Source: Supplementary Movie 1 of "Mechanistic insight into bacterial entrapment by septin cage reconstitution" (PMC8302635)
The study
The authors mix purified human septin complexes (SEPT2-SEPT6-SEPT7, cytoskeletal proteins) with bacteria in a cell-free system, with no host cells, to study whether and how septins interact with the bacterial surface.

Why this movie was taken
It is part of a live, single-cell comparison of septin behaviour with different bacteria and with normal or altered SEPT6. Here the bacterium is Shigella flexneri ΔrfaL, a mutant lacking the O-antigen part of its lipopolysaccharide, and SEPT6 is the normal (wild-type) form. Red is mCherry in the bacterial cytoplasm; green is the septin complex, labelled with msGFP on SEPT6. Bacteria grew in a microfluidic chamber for 2 h at 37 °C in minimal medium, then 2.4 µM septin complex was flowed in. Epifluorescence, single merged panel; imaged every 10 s with 10 z-slices. The printed clock (min:s) runs from 00:00 to 02:30; how its zero relates to septin arrival is not stated. Scale bar 2 µm.

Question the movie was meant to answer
What does the green septin signal do over time relative to the bacterium, where, and how fast?

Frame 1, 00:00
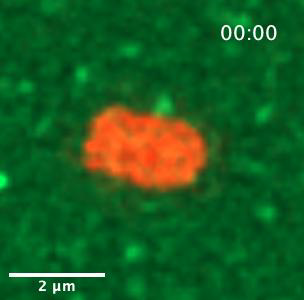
Purified SEPT2-SEPT6-SEPT7 complexes have already reached a lone Shigella ΔrfaL cell, but they have not yet built a visible coat on it. Septins are GTP-binding proteins. In other work, their rod-shaped hexamers join end to end into filaments, favour anionic lipids and micrometre-scale membrane curvature, and form cages around Shigella inside host cells that restrict its actin-based motility (PMC4823020). Here there is no host membrane, actin or signalling, so any recruitment must come from the septins and the bacterial surface. Losing O-antigen removes the long sugar chains of the lipopolysaccharide, which exposes more lipid A, an anionic lipid that septins can bind, in related cell-free work (PMC13732209).

The bacterium retains cytoplasmic mCherry throughout a short rod about 2.6 µm long, so its envelope has not grossly leaked. Septin-msGFP forms a diffuse pool around it with scattered puncta, probably small oligomers or aggregates already assembled in solution. One punctum abuts the long side of the cell, away from the poles. It could be a first attachment site or a particle passing by, and only its persistence can tell. Apart from that spot, the septin signal along the poles and flanks matches the surroundings, so the bright mCherry is not hiding an early layer. The test is whether septins accumulate here, where they start, and how fast.

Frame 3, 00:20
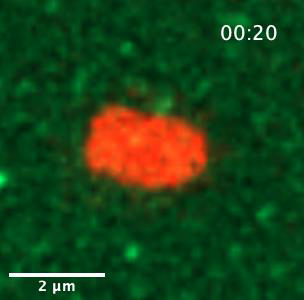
Septins have not begun to coat the bacterium in these 20 s. The septin cluster on its long side stays at the same spot, which rules out a particle simply drifting past, but it loses about a quarter of its brightness and does not spread along the envelope. A nucleating site would be expected to gain subunits, so this cluster is more likely a small assembly held loosely or losing material.

Persistence alone turns out to be a weaker test than I suggested, because many septin puncta well away from the cell also stay put, probably stuck to the chamber surface. Growth on the envelope is the better criterion.

The diffuse septin-msGFP signal also falls by nearly a third, around and over the cell alike, without any gain on the bacterial surface. The stuck puncta keep their brightness above that haze, so bleaching is not the main reason; fewer free septins in the light path, or a change in the display's dark level, fits better. Recruitment to this cell does not explain the fall. The bacterium keeps its mCherry and its shape, so its envelope shows no gross damage.

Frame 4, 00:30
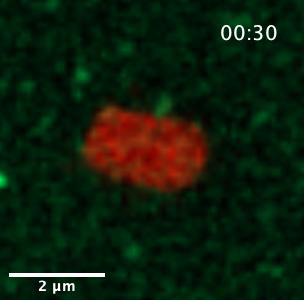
The septins still have not built a coat, but the cluster on the bacterium's long side has held on for another 10 s. It stays in contact with the envelope, and it now stands out more clearly because the septin-msGFP pool around it has fallen by more than half. It dims again, but this time the stuck puncta elsewhere dim too, so this step alone does not show that it is losing material. It points outward rather than spreading along the surface, as a preformed oligomer or short filament held at one end might.

Faint septin-msGFP tints appear at the shoulders of both poles and along one pole. They are no stronger than chance fluctuations in the surroundings, so they are not yet evidence of binding at the strongly curved membrane that septins prefer in other systems; only growth would make them so.

The mCherry nearly halves in a single interval after holding steady, yet the cell keeps its outline and no mCherry cloud spreads outside. A step this abrupt, with the outline equally sharp, points to a change in illumination or display rather than bleaching, focus or lysis.

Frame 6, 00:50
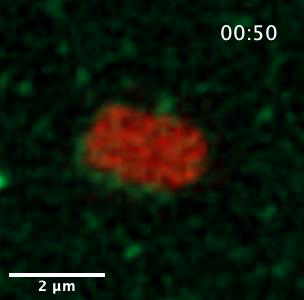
Septins now appear to be starting to collect on the bacterial envelope itself. Between 00:40 and 00:50 a faint, patchy septin-msGFP rim forms around one pole and along the long side opposite the original cluster, and over half of the outline now rises above its surroundings. The surrounding septin signal is still lower than at 00:30, so general brightening does not explain this local gain.

The pole already had a weak trace at 00:40 that has now strengthened, whereas the tints at the pole shoulders did not build steadily and were probably flicker. The original cluster persists without clear growth, but a faint new patch appears on the envelope beside its base. The wider rim is not connected to it, which argues against the cluster being the main nucleating site, although local seeding there is possible. More likely, complexes from solution bind at several places and may then link laterally. Signal along the straighter side means polar curvature alone cannot account for the binding; inside host cells, by contrast, septins usually reach Shigella first at poles or division sites (PMC6299245).

With no host factors present, this suggests direct recognition of the bacterial surface. The rim is uneven and seen only once, so it needs to persist or grow to count as a coat.

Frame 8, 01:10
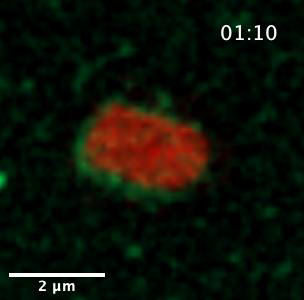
Septins are now building a real coat on the bacterium. The rim that first appeared at 00:50 has about doubled and become more continuous around the same pole and adjoining long side within 20 s. Septin signal brightens across the whole field at 01:00, but the rim's excess over that haze has already doubled then. By 01:10 the surrounding pool has fallen back below its 00:50 level and the same excess remains, so septins are accumulating on the envelope.

Septins also line the other long side as far as the shoulder of the far pole, at roughly three-quarters the strength of the first flank. That side looks thinner partly because a slight channel offset lays it over the mCherry. The tip of the far pole has only about a third of the first pole's signal and no distinct line. Complexes are probably binding the exposed outer membrane at many sites, and lateral assembly may help hold them there. This resolution shows no individual filaments.

The original cluster remains small and outward-pointing, so it is still unlikely to be the main seed, but the patch beside its base has strengthened, most clearly at 01:00. The cell keeps its mCherry, so coating begins without gross leakage.

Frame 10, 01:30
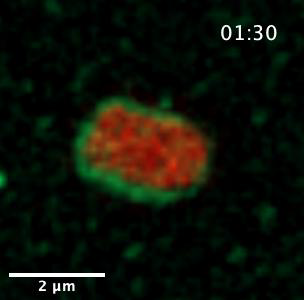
Septins have gone from a one-sided rim to a nearly complete coat, about 40 s after the rim first appeared. The main gain comes by 01:20, when the rim's excess over its surroundings rises by about two-thirds and several brighter septin-msGFP patches sit along both long sides with dimmer gaps between them. By 01:30 the gaps have largely filled, giving a more even band around the first pole and along both flanks. The surrounding pool is low again at 01:30 while the rim's excess is unchanged, so this is real accumulation on the envelope.

Patches that merge fit many independent binding sites, with gaps filled by new complexes from solution or by short filaments joining end to end on the surface, as yeast septins do on flat supports (PMC7545167). Because the brightest patches dim as the gaps fill and the total stays level, some of the evening-out may be rearrangement of bound septins. This movie cannot separate these. More septin signal also overlies the cell body, probably coat above or below it or blur from the rim; it is not mCherry leaking into the septin channel, because none was there when mCherry was brightest.

The far pole's tip has risen too but carries only about 40% of the first pole's signal, so coating is still uneven; surface differences between poles could explain this. The original cluster remains a small outward dot. The patch beside its base is among the brightest on the cell at 01:20, but the coat was already growing elsewhere, so any seeding there was at most local.

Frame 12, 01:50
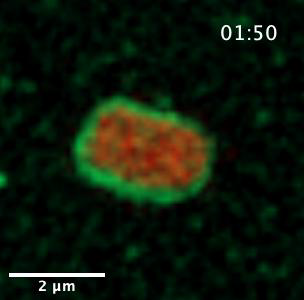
Septins now encircle the whole bacterium with a distinct rim, about 60 s after the rim first appeared. The far pole's tip already carried about 40% of the first pole's signal at 01:30, and by 01:50 it has gained a clear septin-msGFP line at a little over half the first pole's level, slightly stronger at the shoulder beside the flank opposite the cluster. Its signal has been rising alongside the rest of the coat rather than waiting for it, which fits slower binding or fewer sites at this pole better than a coat spreading around the corner, although local extension is not excluded.

The existing coat also gains septins, mostly between 01:40 and 01:50, while the puncta in the surroundings do not brighten comparably. Recruitment therefore continues as the outline closes, probably by filling remaining sites or adding septin layers. More septin signal over the cell body suggests that the coat covers its upper or lower surfaces too, though blur from the rim could contribute; the mCherry is steady, so its fading cannot.

The flank beside the original cluster is patchy again at 01:40 and smooth at 01:50, so evenness in single frames is unstable. The cluster itself does not grow, and the cell still retains mCherry inside an intact outline.

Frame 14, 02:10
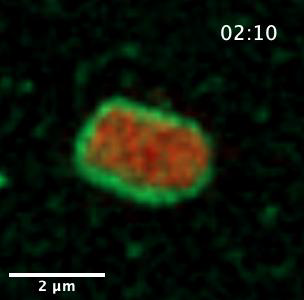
The septins are now consolidating a closed coat rather than spreading to new surface. About 80 s after the rim first appeared, the coat still encircles the bacterium and is only slightly brighter overall than at 01:50. The flank beside the original cluster has become somewhat stronger since 01:50, and septin-msGFP rises most at the adjoining shoulder of the far pole, by about a third. The surrounding pool and stuck puncta are no brighter, so a modest local gain is likely. New complexes may be filling remaining sites or joining septins already bound, while the far pole's tip does not gain and stays at about half the first pole's level.

At 02:00 the coat, free puncta and background all dim together, then recover by 02:10, while the mCherry stays steady. That points to a change in the septin channel as a whole, not septins leaving and rebinding. Septin signal over the cell body falls and recovers fully in step with the rim, as expected if it comes from coat above or below, or from blur of the rim.

The original cluster fades while the coat beside it strengthens, so it remains an unlikely main seed. The bacterium keeps its mCherry and outline, with no visible constriction or gross leakage.

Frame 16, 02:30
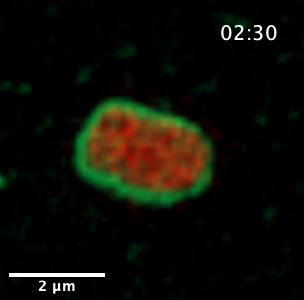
The septins now hold a closed coat around the bacterium, with no clear further growth. Everything labelled with septin-msGFP dims at 02:20. By 02:30 the coat partly recovers while the surroundings stay dark, so it stands out more. The surroundings are at the black level of the display in both frames, so their darkness does not show that free septins have gone. The coat's persistence fits stable attachment, perhaps strengthened by lateral contacts; on flat lipid membranes, bound fly septins exchange negligibly with solution over minutes (PMC8099429), but steady exchange would look the same here. The coat is no brighter than at 02:10, so binding sites may be nearing saturation, or field-wide dimming may hide slow gain. The far pole's tip remains the weakest part, and only a faint trace of the original cluster remains.

Overall, purified septins go from a first rim at 00:50 to full encirclement by 01:50, then consolidate, without host factors. Whether O-antigen loss speeds this needs bacteria that keep it. The bacterium keeps its mCherry and shape, so coating alone causes no visible lysis or constriction here.

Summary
Human SEPT2-SEPT6-SEPT7 complexes coat a Shigella ΔrfaL cell with no host membrane, actin or signalling, so septins and the bacterial surface suffice under these conditions. From 00:00 to 00:40, septins surround the bacterium as a diffuse pool and puncta, with at most a weak trace at one pole by 00:40. One cluster touches a long side but never clearly grows. At 00:50 a patchy rim appears around one pole and the opposite long side, with a small patch beside the cluster's base. The rim about doubles by 01:10, even though the surrounding signal is lower, which indicates real accumulation. Patches on both flanks largely join by 01:30, and a distinct line closes the far pole by 01:50, when the rim's excess is about five times its 00:50 level. The coat then gains little to 02:10 and persists to 02:30 without clear further growth.

Complexes probably bind many envelope sites, then add to or link with bound neighbours; individual filaments are not resolved here, but related cell-free work on another lipopolysaccharide mutant found short filaments running around the cell's circumference (PMC13732209). The same work found that O-antigen loss exposes lipid A and that septin binding rises with that exposure. The bacterium keeps its mCherry and shape, so coating causes no visible lysis or constriction here.

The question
Septins move from no clear coat to a closed one around the bacterium. They begin mainly at one pole and an adjoining flank (00:50, doubled by 01:10), cover both flanks (01:30) and enclose the far pole by 01:50, about 60 s after the first rim. Slight consolidation follows to 02:10, and the coat persists at 02:30.

The movie answers where and when clearly for this cell's outline, but the full question only partly. The delay after septin arrival is unknown, field-wide swings in the septin channel prevent reliable rates, and coverage above and below is likely but not resolved. In the study's E. coli movie, the septin pool arrives but bacteria gain no signal beyond it, so coating is not automatic. With the altered SEPT6, a ΔrfaL cell is coated slowly over minutes while its neighbour is coated fast, so one cell per condition cannot rank speeds. None of these movies shows Shigella with O-antigen.

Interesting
1. Septins coat unevenly: one pole and flank lead, and the far pole's tip stays at about half the first pole's level. It rises alongside the rest, so it seems to bind more slowly rather than later. Old and new poles might differ in surface composition. The order is fairly certain, its cause is not; chamber contact or flow could contribute, while a small channel offset exaggerates the difference between flanks. Tracking pole age across many cells, with bead-registered channels and varied flow direction, would test this.

2. Septins bind a straighter flank about as early as a pole, so polar curvature alone seems not to set the starting site, unlike in host cells, where septins usually reach poles or division sites first (PMC6299245). The flank is still curved around its circumference. Confidence is moderate, from one cell. Comparing spherical and filamentous bacteria, or beads coated with LPS core, would separate curvature from chemistry.

3. The cluster already touching the cell does not grow into the coat, although septins accumulate elsewhere within a minute. A patch beside its base starts with the first rim and is among the brightest at 01:20, so it may seed locally. Otherwise it may be a poorly growing aggregate, with the coat built from smaller complexes. Confidence is moderate that it is not the main seed, low about why. Removing aggregates by centrifugation, varying septin concentration and imaging single molecules would test this.

